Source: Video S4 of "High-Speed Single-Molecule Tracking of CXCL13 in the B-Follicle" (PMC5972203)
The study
The authors built a high-speed fluorescence microscope with tracking software to follow single dye-labelled molecules, and use it to study how chemokines move in solution, in collagen gel and in mouse lymph node sections.

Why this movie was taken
It is an example of raw tracking data in a simplified tissue mimic. No cells are present. Human CCL19, each molecule carrying one far-red Alexa Fluor 647 dye (shown in red), is mixed into a gel of rat-tail type I collagen between slide and coverslip. The collagen itself is not labelled. Single panel: a narrow camera strip under a small illumination spot (about 12 µm wide), 0.59 ms exposure, about 0.65 ms per frame; the printed clock runs from 0 to 49 ms and playback is slowed 100 times. White lines drawn by the software mark tracked molecules; the solid white bar at lower right is the 1 µm scale bar. Grainy background includes camera noise.

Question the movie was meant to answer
How do individual CCL19 spots behave over time in collagen, in position and in brightness?

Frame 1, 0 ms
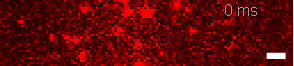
CCL19 is a small, positively charged chemokine that dendritic cells and lymph-node stromal cells secrete to guide CCR7-bearing T cells and dendritic cells. Its reach in tissue depends on how fast it diffuses and how often it sticks to matrix. Here that problem is reduced to CCL19 in an unlabelled, water-filled mesh of collagen I fibrils, with no cells or receptors to capture or degrade it. A freely diffusing protein this small would be expected to cover roughly half a micrometre per 0.65 ms frame, whereas one held on a fibril should stay put. Position therefore reports mobility and binding. Brightness reports the single Alexa Fluor 647 dye, which can blink, bleach in one step or drift out of focus.

At 0 ms, about ten CCL19 spots stand out from the grain, most of them compact and roughly half a micrometre across, as expected for single emitters blurred by optics and some motion. They are scattered, with no fibril pattern evident. The two brightest neighbours, near the middle of the illuminated zone, may be better lit, better focused or more than one molecule; their display is saturated, so intensity cannot decide. No tracks are drawn yet, and one frame cannot separate bound from mobile CCL19.

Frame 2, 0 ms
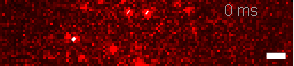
Some CCL19 is moving far less than free diffusion would carry it, so several molecules are probably held or slowed in the gel. The clock still reads 0 ms, so about one exposure has passed. The first tracks join the two bright neighbours and one spot to their left to their earlier positions by steps of about 0.2 µm or less. Steps that short may be mostly localisation error, and one step cannot exclude a free molecule making a short move. Several untracked spots also persist nearby, including one at the lower edge and one right of centre.

A little CCL19 turns over within the same interval. One spot near the centre of the beam vanishes, and a compact one appears about 1 µm below it. CCL19 diffuses in collagen gel at about 129 µm²/s in other work (PMC7617951), so a free molecule would occasionally jump that far; separate molecules leaving and entering focus, or dye blinking, fit equally well. A second spot, beside the new one, dims to roughly half without going out, and the left bright neighbour also dims without vanishing, so neither is evidence of bleaching.

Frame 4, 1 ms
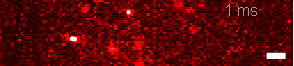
Two CCL19 molecules now look truly held, because successive steps turn back on themselves instead of adding up. Over about 1.3 ms, the left bright neighbour's track folds into a knot about 0.2 µm across, and the track farther left stays within about 0.4 µm. Free CCL19 would be expected to spread by roughly 0.7 µm in that time, so localisation error around a nearly fixed point fits better than a free molecule's short move. What holds them is not shown. Collagen is a candidate, though other work treats CCL19 as not binding matrix (PMC7617951), so trapping in a tight pore or sticking to glass also deserves weight. A third spot, below the bright pair, also stays put and gains its first short track.

The right bright neighbour dims in place to less than half, then falls to background. Its single dye may have bleached or blinked off partway through an exposure, or the molecule may have been released and left focus; a doubly labelled spot losing its dyes in turn is also possible. The spot beside the third, dimmer a moment ago, brightens again in place, which favours a held, flickering molecule over turnover there.

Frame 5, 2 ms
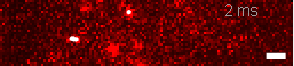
Two CCL19 molecules remain tracked and held, so binding, or at least confinement, now outlasts about 2 ms for both. A free molecule would be expected to wander nearly 1 µm in that time. The left bright neighbour's track is still a knot about 0.2 µm across. The track farther left keeps its left end and lengthens by under 0.1 µm at the other, still within 0.5 µm including line thickness. That growth is small enough to be localisation error, so it is not evidence of sliding along a fibril.

The third spot, below the original bright pair, has lost its line but is brighter and broader in the same place. The molecule is therefore probably still held and the software merely failed to link it; a second molecule arriving nearby is possible. The spot beside it and the one right of centre dim slightly but keep emitting where they were. Dimming of this size is within photon noise for such short exposures, so it shows neither bleaching nor departure. The right bright neighbour stays dark.

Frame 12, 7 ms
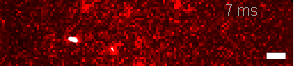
Several CCL19 molecules stay held for about 7 ms in total, long enough for a free molecule to wander roughly 1.5 µm. The left bright neighbour and the molecule farther left each lose their track and regain it at the same place. The farther-left molecule rebuilds a path still within about 0.5 µm, which fits confinement or repeated localisation error, with no sustained drift along a fibril.

The third spot, below the original bright pair, never leaves and is tracked again with a step of about 0.1 µm, so its case for being held is strong. The spot beside it fluctuates in place for several milliseconds and dims somewhat now. Its brightness therefore varies without departure, probably through photon noise or brief blinking, although another molecule reoccupying the same sticky site is possible.

The left bright neighbour is again untracked, but diffuse signal remains at its site. Its dye is still emitting, so a missing line here reports failed linking and not bleaching or release.

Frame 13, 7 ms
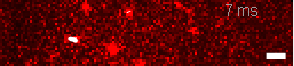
CCL19 remains held at its established sites over roughly one more frame, while one of the molecules between them goes dark. The farther-left track is unchanged, so its confinement gains only that extra frame of support. The third spot loses its short track yet becomes brighter and broader in place. The missing line therefore reflects failed linking rather than release; photon noise, slight defocus or a second molecule arriving nearby could each explain the broadening.

The left bright neighbour, near the upper edge about 2 µm from the third spot, sharpens and is relinked at its original place with a step of about 0.2 µm. It is the same held molecule or site, now about 7 ms old. Spots at the upper left and lower edge also persist, untracked.

The spot beside the third drops to background. It had emitted in place since the start without a fully dark frame, so one dye switching off fits well, whether by bleaching or blinking; release into fast diffusion would look the same. Farther right, the spot right of centre brightens again where it stood at 0 ms, so this is flicker of a retained molecule and not an arrival.

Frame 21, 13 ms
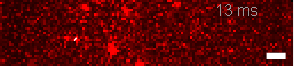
The left bright neighbour keeps behaving like a held CCL19 molecule. Over about 4 ms its new track grows only into a knot about 0.3 µm across, where free diffusion would be expected to carry it more than 1 µm. The track then ends, but signal remains there, so linking failed and the molecule was not clearly released. Its holding now approaches 13 ms.

The farther-left molecule keeps its track until about 11 ms, then is picked up again with one short step. Signal there briefly shows two lobes about 0.45 µm apart along the old track. That track may therefore combine two neighbouring CCL19 molecules, although photon noise could split one dim spot.

The third spot is tracked only briefly yet stays bright in place, so its holding also approaches 13 ms. The spot beside it has stayed dark for several milliseconds. Another molecule, one of two spots about 0.6 µm apart at the upper edge toward the right, was lit from the start and falls to background near 12 ms while its neighbour stays bright. A lone loss like this suits one dye bleaching or entering a dark state, or one molecule leaving. The spot right of centre dims but still emits in place.

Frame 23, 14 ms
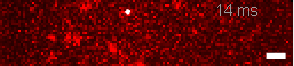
The left bright neighbour, near the upper edge, is still held at about 14 ms. The software picks it up again at its old site, and over about 1.3 ms its path folds into a knot roughly 0.2–0.3 µm across, where free diffusion would be expected to carry it about 0.7 µm. Its last track therefore ended without release. Its signal is now only about half its usual strength, which may be noise or a dye that switched off partway through the exposure.

At the farther-left site, signal weakens and then returns as two lobes about 0.45 µm apart, matching the pair seen at 12 ms. That recurrence strengthens the case for two neighbouring CCL19 molecules, perhaps on one fibril, and some of the long path drawn there may be linking between them. Noise could still break up one dim spot.

The third spot dims somewhat and narrows in place, with no clean step to call bleaching. A weak spot about 0.8 µm left of the paired site brightens. It has been faintly lit at that position since the start, so this is probably another held molecule, dimly illuminated or out of focus, fluctuating in place; a fresh arrival is unnecessary.

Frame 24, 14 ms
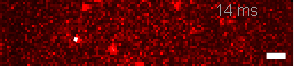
The paired site farther left now gives one clear CCL19 molecule. The lobe nearer the third spot is tracked within about 0.2–0.25 µm, while its partner fades. Unequal fading fits two neighbouring molecules whose dyes fluctuate separately, but after a single frame, photon noise splitting one dim spot remains possible. Either way, the site still holds CCL19 at about 14 ms.

The left bright neighbour, near the upper edge, now goes fully dark. It emitted at one place for about 14 ms, fell to about half in the previous exposure and is at background in this one, with no distinct spot beside it to show where it went. Its earlier track breaks never left the site empty, so this is a different kind of event. A single dye switching off partway through an exposure fits best, by bleaching or entry into a dark state; release into fast, blurred diffusion would look similar.

The third spot is compact again and carries a very short track in place, so its last dimming was not a lasting loss of dye. The weak spot left of the pair dims again, as it has before, which needs no departure. The lower-edge and upper-left spots persist.

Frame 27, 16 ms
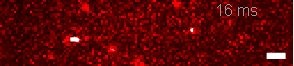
CCL19 is still held at the farther-left site, but its lengthening path now looks more like two neighbouring molecules than one sliding along a fibril. Over about 2 ms the track grows from roughly 0.2 to 0.5 µm, line thickness included, toward a separate lobe that brightens beyond its end before the path reaches it. Linking between two alternately bright dyes explains this well; a real hop of one molecule is possible, and noise is now a weaker explanation.

The molecule right of centre brightens and is tracked for the first time, at the place where it has emitted since 0 ms. Its steps stay within about 0.2 µm, so it has probably been held for about 16 ms. Tracking starts because its signal became strong enough to link, not because it was captured now.

The third spot flares untracked, then dims but is relinked in place, so its holding also reaches about 16 ms. The left bright neighbour, lost at 14 ms, has not returned. Bleaching, release or a dark state all remain possible, since Alexa Fluor 647 off-times in other work ran from several milliseconds to tens of seconds (PMC4444241).

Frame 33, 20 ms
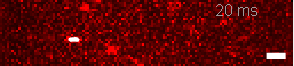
CCL19 at the third site fluctuates rather than leaves: it is tracked within about 0.2 µm around 18–19 ms, falls to little more than half its recent brightness for one frame, then returns bright and broad in place by 20 ms. One held molecule explains this most simply, with photon noise or a dark spell shorter than one exposure dimming it; quick replacement at a sticky site is a less simple alternative. Holding there now approaches 20 ms, when free diffusion would be expected to spread a molecule by nearly 3 µm.

The farther-left path lengthens by under 0.1 µm, then stops growing from about 17–18 ms. That plateau weakens sliding along a fibril and fits two neighbouring molecules, or one confined.

The molecule right of centre is relinked in place near 18 ms, then weakens again. Its signal stays above background at the same position, so it is probably still held after about 20 ms, and the lost line reports only weak emission. The upper-left spot persists, while the lower-edge one weakens by 20 ms. The left bright neighbour remains dark, now for about 6 ms.

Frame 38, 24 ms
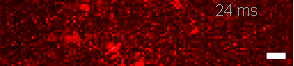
CCL19 at the third site repeats its dip and recovery: it is tracked over about 0.2 µm near 22 ms, sinks close to background for one frame, then returns in place and is relinked by 24 ms. This brief, deeper dip strengthens the reading of a held, blinking molecule, although replacement at a sticky site remains possible. Near 23 ms its signal stretches by roughly 1 µm for one frame, perhaps as a second molecule passed close by. Holding now approaches 24 ms.

The farther-left track barely changes, then ends near 23 ms. Signal remains there at both lobes and broadens by 24 ms, so dim or overlapping dyes probably defeated the linking, and release is not shown.

The lower-edge spot, weak at 20 ms, brightens again in place, so that dip was not bleaching. The molecule right of centre also persists untracked at its usual position, so its loss of line at 20 ms was not release. The upper-left spot stays put.

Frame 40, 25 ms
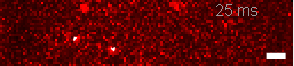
CCL19 stays held at both established sites over about 1.3 ms, when a free molecule would be expected to spread by roughly 0.7 µm. At the third site the path folds back into a small V about 0.2 µm across, so its steps still do not add up and look like localisation error around a nearly fixed point. Holding there now reaches about 25 ms.

At the farther-left site, a molecule is relinked within about 0.25 µm, confirming that the track lost near 23 ms did not mean the site had emptied. The tracked molecule is the lobe nearer the third spot, and untracked signal sits about 0.4 µm beyond it, again favouring two neighbouring dyes.

The lower-edge molecule drops from bright to about half within one frame, near enough to background that it is hard to see. A dye that was dark for part of the exposure would do this, but photon noise could contribute, and after one frame release is not excluded. The molecule right of centre also fades to background level for this frame, after emitting in place since the start, while the upper-left spot holds its place.

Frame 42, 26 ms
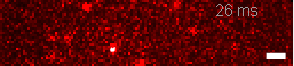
CCL19 at the farther-left site now gives good evidence for two neighbouring molecules rather than one hopping along a fibril. Two lobes about 0.45 µm apart emit together, and then the tracked one, nearer the third spot, falls to background while its partner stays where it already was. The partner was lit before the loss, so a simple jump does not explain it. The lost molecule had emitted in place for about 26 ms and may have bleached, entered a dark state or been released. The weak spot about 0.8 µm beyond the partner brightens where it has been faintly lit all along, so it is probably another held molecule.

The third site stays bright, its path a knot about 0.25 µm across, so holding there reaches about 26 ms. The lower-edge molecule returns in place after one dim frame and stays on, which favours blinking or noise over bleaching, although replacement remains possible.

The molecule right of centre also returns at its old position after its single dark frame and stays within about 0.1 µm. That is recovery of a retained molecule, most simply by blinking. The upper-left spot persists.

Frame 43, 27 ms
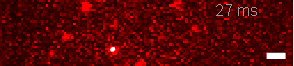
CCL19 at the farther-left site keeps emitting from the partner position while its neighbour, the lobe nearer the third spot, stays dark. The partner shifts by less than 0.1 µm and becomes more compact, so it is probably still held, not following its lost neighbour. This fits the two-molecule reading, with the neighbour bleached, in a dark state or released. The weak spot about 0.8 µm beyond the partner sinks into noise for this frame. It has done so before and come back at the same place, so one dark frame does not argue against a held molecule there.

The third site stays bright and tracked within about 0.25 µm, taking its holding to about 27 ms. The upper-left and lower-edge molecules also keep their places, and the latter's continued emission makes its one-frame dip more likely blinking or noise than bleaching. The molecule right of centre dims but moves by only about 0.1 µm. Having emitted there since the start, it too has probably been held for about 27 ms.

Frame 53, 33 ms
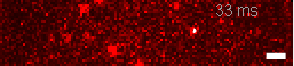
CCL19 at a fixed upper-edge site toward the right shows the clearest reversible dark period so far. Steadily lit since the start, it falls to background at about 27–28 ms, stays dark for about 5 ms and returns at the same position by 33 ms. Dark-state blinking of one held molecule explains this well; in other work Alexa Fluor 647 off-times ranged upward from several milliseconds (PMC4444241). A new molecule taking the same site is less simple.

The molecule right of centre brightens near 31 ms and is tracked, its path folding into a knot about 0.2 µm across. It has emitted there since 0 ms, so holding reaches about 33 ms.

The third site fades close to background at 28 ms, recovers in place by 29 ms and is tracked at 29–31 ms. Its track is missing again by 33 ms, but its bright signal remains. The farther-left partner and the weak spot beyond it flicker in place, while the lobe nearer the third spot stays dark. The lower-edge and upper-left molecules persist. A one-step track farther right lies on a faint fixed spot near the beam's edge, so it is probably weak held signal.

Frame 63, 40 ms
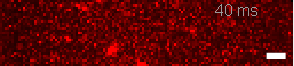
CCL19 stays held at the third site to about 40 ms, when free diffusion would be expected to spread a molecule by about 4 µm. The molecule is relinked near 35 ms, and by 38 ms its path has only thickened into a knot roughly 0.3 µm across, line thickness included. By 40 ms that track is gone, yet bright signal remains in place, so linking failed rather than the site emptying.

The molecule right of centre loses its track by 35 ms, but a fluctuating spot stays within about 0.2 µm. Its dye is still emitting while held, and bleaching or release is not shown.

The lower-edge molecule falls to background near 38 ms for two frames, then returns in place by 39 ms. A dark spell of just over 1 ms with recovery favours blinking. The upper-edge molecule toward the right, back since 33 ms, keeps its position and then sinks close to noise by 40 ms; after its earlier recovery, this alone cannot be called a loss. The upper-left molecule weakens at 40 ms, while the farther-left partner stays lit and is briefly linked near 39 ms.

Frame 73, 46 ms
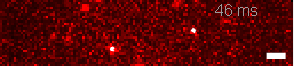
CCL19 is still held at several sites in the gel, and recovery of weak spots favours blinking or noise over loss. The third site keeps emitting and is tracked from 42 ms; after a break in linking near 44 ms, its new path again folds into a knot about 0.25 µm across. Holding there now reaches about 46 ms, when free diffusion would be expected to spread a molecule by more than 4 µm.

The molecule right of centre brightens and is relinked near 43 ms and again at 45–46 ms, within about 0.3 µm. It has been visible at this position since the start, so if it is one molecule its holding also reaches about 46 ms; a replacement at the same sticky site is less simple but possible.

The upper-edge spot, close to noise at 40 ms, brightens again in place, and so does the upper-left one. The farther-left partner is tracked near 42–44 ms, then loses its line by 46 ms while still emitting at its usual position. The lobe beside it, dark since 26 ms, has not returned. The lower-edge molecule dims at 46 ms, too recently to call bleaching or release.

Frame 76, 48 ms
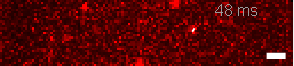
CCL19 at the third site goes dark abruptly after about 48 ms of holding. It stays bright and broad at 47 ms and is relinked at 48 ms with a step of about 0.2 µm, then falls to background within one frame. With no preceding drift, one dye switching off fits well, although release into fast, blurred diffusion would also leave nothing to track. This is its first fully dark frame since it appeared, its earlier dips being partial, and a single dark frame cannot establish bleaching.

The molecule right of centre loses its line at 47 ms but is relinked in place, extending its probable holding to about 48 ms. The lower-edge molecule recovers, so its dimming at 46 ms was not bleaching. The upper-edge spot also strengthens in place and the upper-left one persists, while the farther-left partner still emits, somewhat weakly.

Farther right, two short tracks each last one frame at different positions. Both lie on faint spots that have kept their places near the beam's edge throughout, so they are more likely dim held molecules, only now and then bright enough to link, than passing ones.

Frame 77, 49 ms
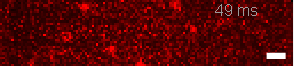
CCL19 most likely remains held at the third site: after about one dark frame, a compact spot re-emerges at what appears to be the same position. A lasting bleach at 48 ms would not allow that recovery, so blinking of one held molecule is now the simpler reading. A newly arrived molecule at the same sticky site remains possible, and one bright frame cannot separate them. If it is the same molecule, holding there spans almost the whole 49 ms record.

The molecule right of centre loses its line but stays compact in place, so the missing track is not release. The upper-left molecule persists. The upper-edge and lower-edge spots weaken slightly, no more than their earlier flicker, and the farther-left partner brightens a little.

Over the movie, most visible CCL19 keeps its position while its brightness fluctuates. Five molecules lit at 0 ms have gone dark without returning, among them both members of the original bright pair; the rest flicker, or go dark briefly and recover. That supports retention in the preparation with dyes switching off one by one. Fast molecules are easily missed, and with unlabelled fibrils the binding partner, collagen or glass, remains unproven.

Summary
In tissue, a chemokine's reach depends on how fast it diffuses and how often matrix holds it. The CCL19 visible here is almost entirely a held, or at least confined, fraction. Nearly every spot sits at a fixed site already lit within the first frames. The upper-left, right-of-centre and lower-edge molecules, one upper-edge molecule and the farther-left partner all last from 0 to 49 ms, and average positions of the steady, well-separated spots drift by no more than about 0.05 µm. The third site emits from the second frame to the end, with one fully dark frame at 48 ms.

Five molecules go dark and do not return: the right bright neighbour by about 1–2 ms, the spot beside the third at 7 ms, a second upper-edge spot at 12 ms, the left bright neighbour at 14 ms and one lobe of the farther-left pair at 26 ms. The upper-edge survivor instead goes dark for about 5 ms near 28–33 ms and recovers.

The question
In position, trackable CCL19 spots stay within 0.2–0.6 µm, although free diffusion would be expected to spread a molecule by over 4 µm in 49 ms. The longest path, at the farther-left site, joins two neighbouring molecules. Missing tracks mostly report failed linking, because signal usually stays in place. Only a few brief spots, in the first two frames, could be moving molecules. Fast molecules blur and escape linking, so the true mobile fraction is unknown.

In brightness, spots flicker in place, blink off for one to several frames, or fall to background within one or two frames. Such steps suit one dye switching off, without visible movement first. Bleaching is the simplest cause of the lasting losses, but Alexa Fluor 647 off-times in other work run from several milliseconds to tens of seconds (PMC4444241), and release would also look abrupt. Saturated display prevents counting dyes.

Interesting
1. A long-lived held pool is unexpected. Other work treats CCL19 as not binding matrix and measures about 129 µm²/s in collagen gel (PMC7617951), though CCL19 gradients in collagen fall off more steeply than those of neutral dextran (PMC9234131). A held minority could coexist with fast bulk diffusion. I am confident of the retention and unsure of its cause; glass adhesion or aggregates could mimic it. Label the fibrils, image well above the glass, and compare with collagen-free gel.

2. Losses come one at a time, and some reverse. If bleaching sets most of them, residence at a site is longer than this movie can measure. I am moderately confident. Vary laser power: bleaching and blinking should speed up, release should not. CCL19 in two dye colours would reveal exchange at a site.

3. The farther-left site holds two emitters about 0.45 µm apart; one goes dark at 26 ms and the other stays. A weaker fixed spot lies about 0.8 µm beyond. CCL19 may bind repeatedly along one fibril. I am confident of two emitters and unsure they share a fibril. Map many sites against labelled fibrils and test whether pairs exceed chance.

